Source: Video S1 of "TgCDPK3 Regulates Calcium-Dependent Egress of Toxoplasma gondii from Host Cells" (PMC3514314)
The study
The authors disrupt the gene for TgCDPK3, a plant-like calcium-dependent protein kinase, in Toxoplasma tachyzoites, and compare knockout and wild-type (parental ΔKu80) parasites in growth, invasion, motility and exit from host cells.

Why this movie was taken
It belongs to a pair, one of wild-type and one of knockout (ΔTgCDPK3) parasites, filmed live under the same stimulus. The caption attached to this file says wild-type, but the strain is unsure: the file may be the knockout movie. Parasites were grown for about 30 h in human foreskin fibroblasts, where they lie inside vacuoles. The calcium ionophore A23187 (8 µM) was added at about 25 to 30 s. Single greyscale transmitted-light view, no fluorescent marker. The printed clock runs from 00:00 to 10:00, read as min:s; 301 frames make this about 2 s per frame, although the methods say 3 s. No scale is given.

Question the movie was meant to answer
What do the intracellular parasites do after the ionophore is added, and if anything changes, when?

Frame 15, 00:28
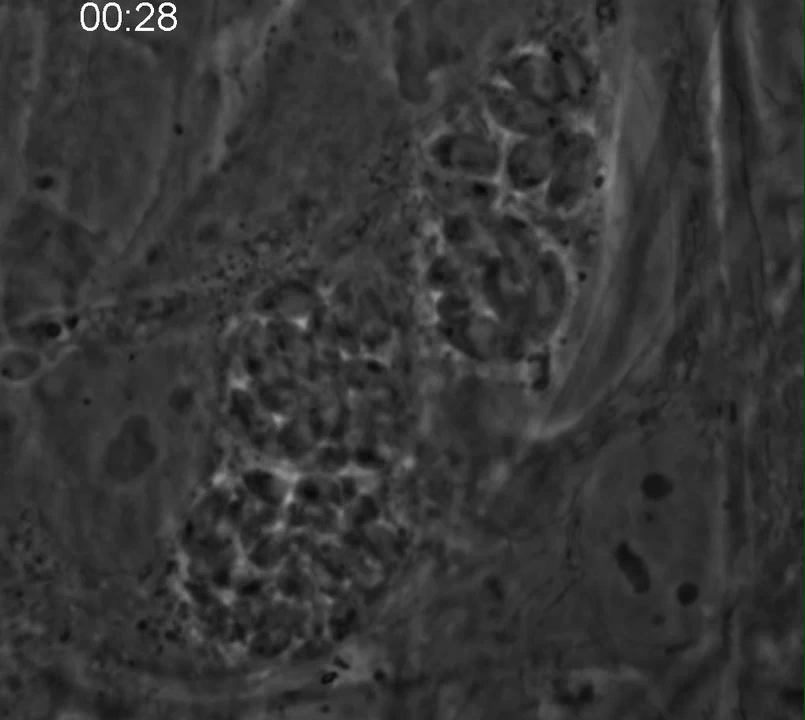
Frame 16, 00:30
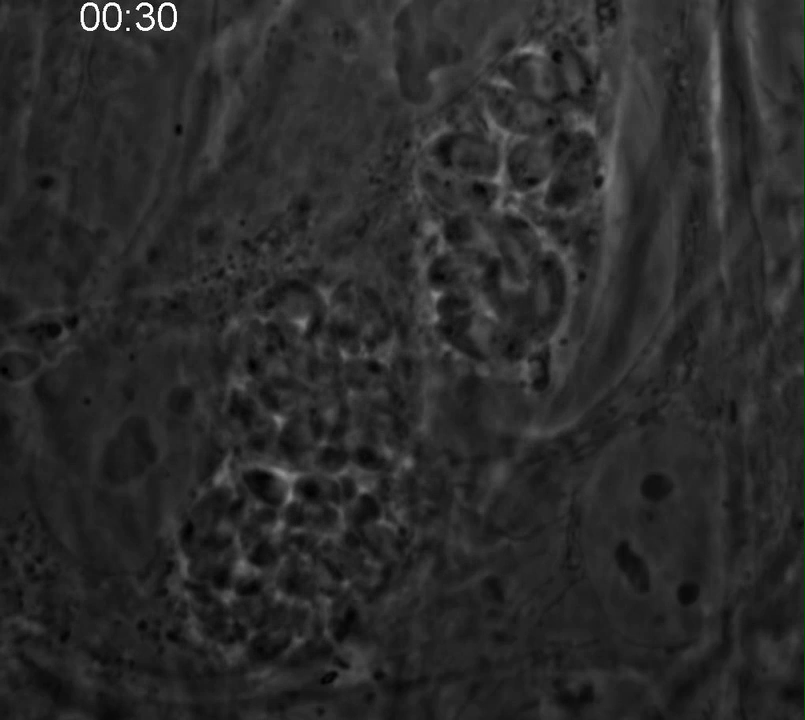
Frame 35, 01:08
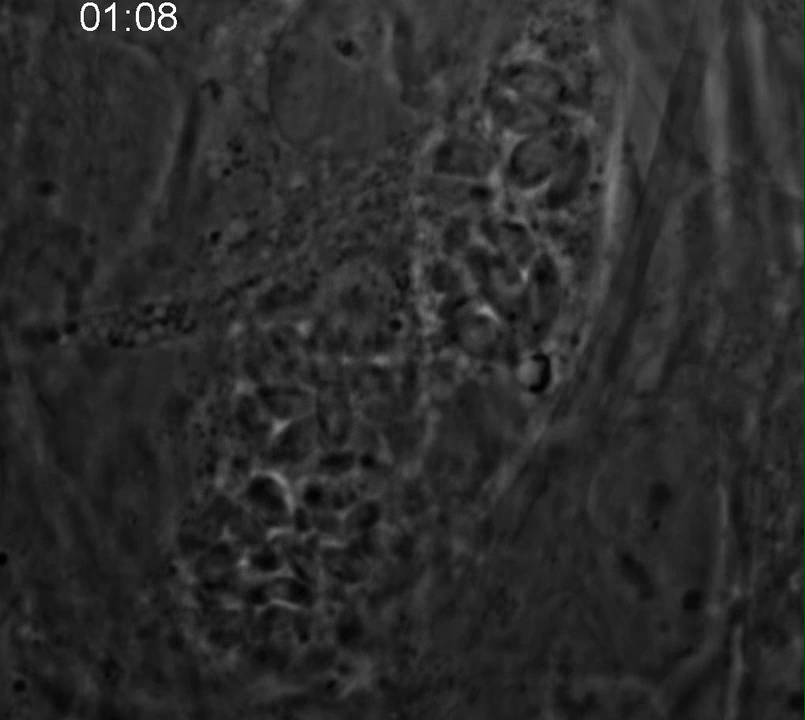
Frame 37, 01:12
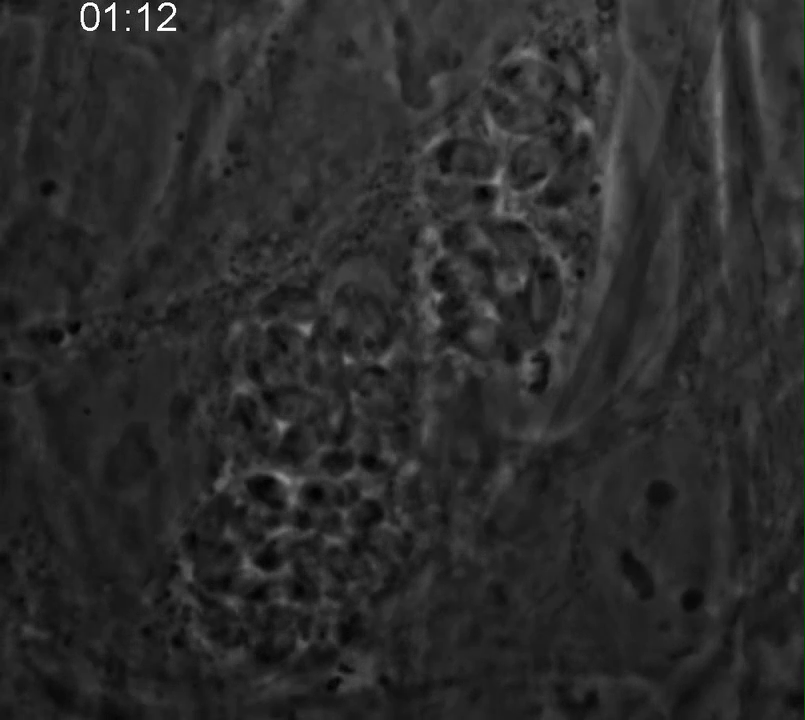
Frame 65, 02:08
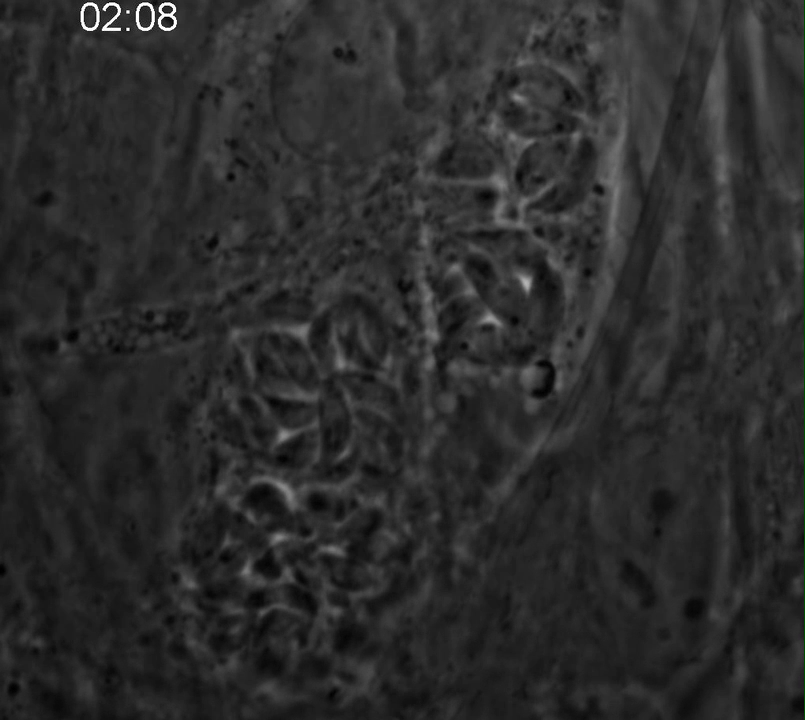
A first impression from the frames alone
Parasites respond on the schedule of exit, then stop inside the vacuole. From about 00:50 to 01:54 the tachyzoites turn from vague rounded profiles into broad, sharply outlined cells pressed along thin bright lines, while host nuclei and fibres change much less. The burst then dies down and no vacuole opens by 10:00. My earlier note records that the paired movie starts leaving near 01:26, so this response falls at the time exit would begin. Inference: calcium was sensed and an early step (conoid extrusion, twisting, swelling or tighter adhesion) ran, but secretion and sustained motor force did not follow. This would split the calcium response into a step that needs little TgCDPK3 and one that needs it. It could also be a vacuole tilting in depth.

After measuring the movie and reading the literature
Mutant Toxoplasma stirs on cue but stays in
In one filmed field, Toxoplasma lacking the kinase CDPK3 shift about inside their vacuoles at roughly the time normal parasites leave, then settle and stay in; the source paper already reports this.

Toxoplasma leaves its host cell by a calcium-driven sequence: the conoid extrudes, micronemes are secreted, the vacuole membrane opens and the parasite glides away. The claim is that parasites in this movie begin that sequence on time and then stop.

The tests needed come first. A vehicle control and z-stacks do not exist, so the cause cannot be tested here and tilt in depth is not fully excluded. A comparison with the pre-ionophore rate can be made, and it is mixed: only 2 of 4 vacuole regions rise above their starting rate, the ring vacuole (1.20 times) and the middle clone (1.42 times). The upper and lower regions do not (0.77 and 0.45), and the opening 26 s are noisy everywhere.

What holds is the timing of settling. At 01:12-01:54 all 4 regions change faster, relative to later times, than any of 26 host tiles. The middle clone peaks at 01:36-01:54 and falls about sevenfold by 03:00. A refocus does lie inside the window, but change continues for 84 s without one while host patches stay better correlated, and when most host features return near the starting focus the packing is different. One host nucleus patch, however, recovers no better than the vacuoles (0.52). No vacuole opens in 4 of 4 by 10:00.

The strain is settled: Fig 3F prints this file as knockout and the file captioned S2 as wild type, so the two are swapped. Wild-type parasites leave at about 01:20-01:30, so the timing comparison is fair. In Video S3 one knockout vacuole is also active at 01:20-01:44 and calmer by 02:48, though without earlier frames. In Video S5, with cytochalasin D, 0 of 2 knockout vacuoles show a burst; that may mean the movement needs actin, or that 10 s sampling missed it.

The inference is the paper's own. It reports conoid extrusion at the normal time, slight rearrangement in a limited space, an apparently intact vacuole and no detectable microneme secretion inside cells, and proposes that CDPK3 amplifies a weak calcium signal. Complementation restores exit. Later papers place CDPK3 upstream of myosin A phosphorylation and of cAMP and lipid signalling.

Seen: movement that settles, and no exit. Untested: cause, and which early step it is. The only addition is a per-vacuole time course in one field, which is too little to be a new finding.

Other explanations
1. Movement already under way before ionophore, merely settling: fits upper and lower regions, where the pre-ionophore rate is highest; against it, middle and ring rise after 00:30. About 0.12. 2. Focus or vacuole tilt: a refocus lies in the window and there is no z-stack; against it, change continues for 84 s without refocus and the old packing is not found again. About 0.08. 3. Disturbance on addition, or host contraction: no vehicle control and the host edge also moves; but host tiles do not show the 01:12-01:54 excess. About 0.05.

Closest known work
Nearest: PMC3514314 (source, opened): same movie and same reading; left over is only a per-vacuole time course. PMC3510250 (opened, passages): Tgcdpk3 mutants fail ionophore-induced egress and permeabilize late, with normal extracellular secretion; no intravacuolar rearrangement in the passages read. PMC4636360 (opened, passages): CDPK3 phosphorylates myosin A; 22.8% against 85.8% motile 2 min after buffer switch; extracellular assay. PMC9624417 (opened, passages): CDPK3 loss delays egress and phosphorylation, and it cites Stewart et al. that calcium release is not delayed.

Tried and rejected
Whole-frame difference and sharpness: dominated by refocus. A left host patch as control: noisier than the vacuoles at 6 s lag, 0.03-0.10, replaced by chosen patches, then by 26 host tiles. My first claim of a burst in three regions: dropped, since upper does not exceed its pre-ionophore rate. One script returned no output. Conoids could not be made out. Vehicle control and z-stacks do not exist for this movie. Positive check: the 6 s measure rises to 0.7-0.9 at visible exit in s006.

